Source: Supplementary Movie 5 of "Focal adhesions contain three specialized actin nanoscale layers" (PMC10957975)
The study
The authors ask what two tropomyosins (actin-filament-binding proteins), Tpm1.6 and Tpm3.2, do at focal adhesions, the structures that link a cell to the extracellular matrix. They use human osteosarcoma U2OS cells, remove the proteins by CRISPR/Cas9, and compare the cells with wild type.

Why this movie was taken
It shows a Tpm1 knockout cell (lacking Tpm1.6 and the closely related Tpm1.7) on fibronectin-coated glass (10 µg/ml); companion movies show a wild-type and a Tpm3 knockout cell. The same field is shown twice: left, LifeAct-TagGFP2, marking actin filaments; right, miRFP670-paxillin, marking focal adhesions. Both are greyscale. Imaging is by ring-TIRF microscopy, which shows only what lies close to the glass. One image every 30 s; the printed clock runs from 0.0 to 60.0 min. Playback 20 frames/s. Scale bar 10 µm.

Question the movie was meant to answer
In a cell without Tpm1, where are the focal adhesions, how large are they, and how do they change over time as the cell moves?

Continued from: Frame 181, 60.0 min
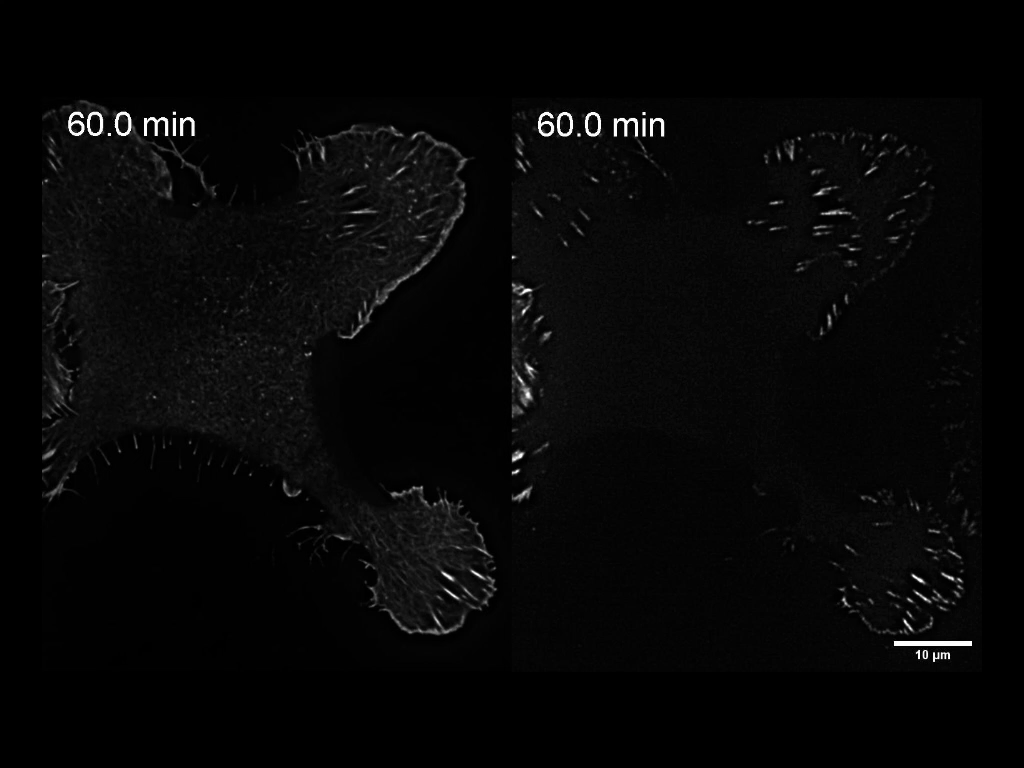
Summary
A migrating cell pushes its edge with polymerising actin and grips fibronectin through integrin contacts that recruit paxillin. Where actin bundles engage these contacts, some elongate; others disassemble. Over 60 minutes this Tpm1-knockout cell kept its grips inside the lobes in place while its margins switched between protrusion and retraction. The upper lobe first filled its lower flank (0–21.5 min), then extended its tip and shoulder (from about 30 min), and finally restarted part of the flank (after about 56 min). Its tip gained about 9 µm, with small paxillin dots following the LifeAct-rich rim. Dots became streaks mainly where protrusion slowed: around the upper tip and the lower lobe's outer corner by 21.5 min, and at the upper lobe's lower flank from about 37 min. The lower lobe spread until about 20–25 min, then stalled, and its inner flap collapsed after about 44.5 min. The underside receded about 10 µm, the neck halved in width by 21.5 min, and the far upper margin collapsed to a retraction fibre, dragging some adhesions with it. The adhesion-free concave edge drifted outward until about 52.5 min.

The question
Partly. Adhesions lie in and around the lobes and along the far margins (densest at the far side, where some may belong to a neighbour), and the concave edge and central body have almost none. New contacts are submicrometre dots; streaks (over 1 µm) have a median length of 1.4–1.7 µm, with the longest tenth above about 2.7–3 µm. In the wild-type companion movie the same measure gives 1.5–2.0 µm and 2.8–4.0 µm, longer at the start but overlapping from 30 min. Of the streaks present at 0 min, 74% of sites are still occupied at 30 min and 56% at 60 min, against 37% and 13% in the wild type, whose margins move more; 15% would overlap by chance here. The upper lobe's foremost adhesions go from 1–2 µm to about 9 µm behind the edge, the innermost from 14 to 22 µm. With one cell of each genotype, none of this can be assigned to Tpm1.

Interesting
Paxillin streaks without matching LifeAct appear about 3 µm beyond the lower lobe from 15–17.5 min and spread by 60.0 min, probably from another cell with little LifeAct. The lobe's upper edge stops near 20 min and its outer edge near 25 min, so contact inhibition is possible. Most of the outer advance was already over by 13.5 min, however, and the streaks never reach the lobe; confidence is low. Comparing isolated and colliding lobes, with a membrane marker, would test it.

The concave edge moves about 6 µm outward without visible paxillin clusters or a LifeAct-rich rim. The movement is clear, the cause is not: membrane tension, cytoplasmic flow, or a raised sheet settling into the TIRF zone. Confocal stacks with a membrane dye would distinguish these.

Adhesions meet two fates. Those inside the upper lobe outlast the front's departure, while one at the far upper margin slides about 7 µm inward between 21.5 and 50.5 min and then vanishes. Sliding suggests pulling by a retracting edge. In wild-type U2OS cells adhesions elongate along actin-bundle templates, at a rate that hardly changes when tension is cut by 75% (PMC3726642), so elongation or persistence here need not mean high load. Traction microscopy and paxillin photobleaching would show which adhesions bear load and exchange molecules.

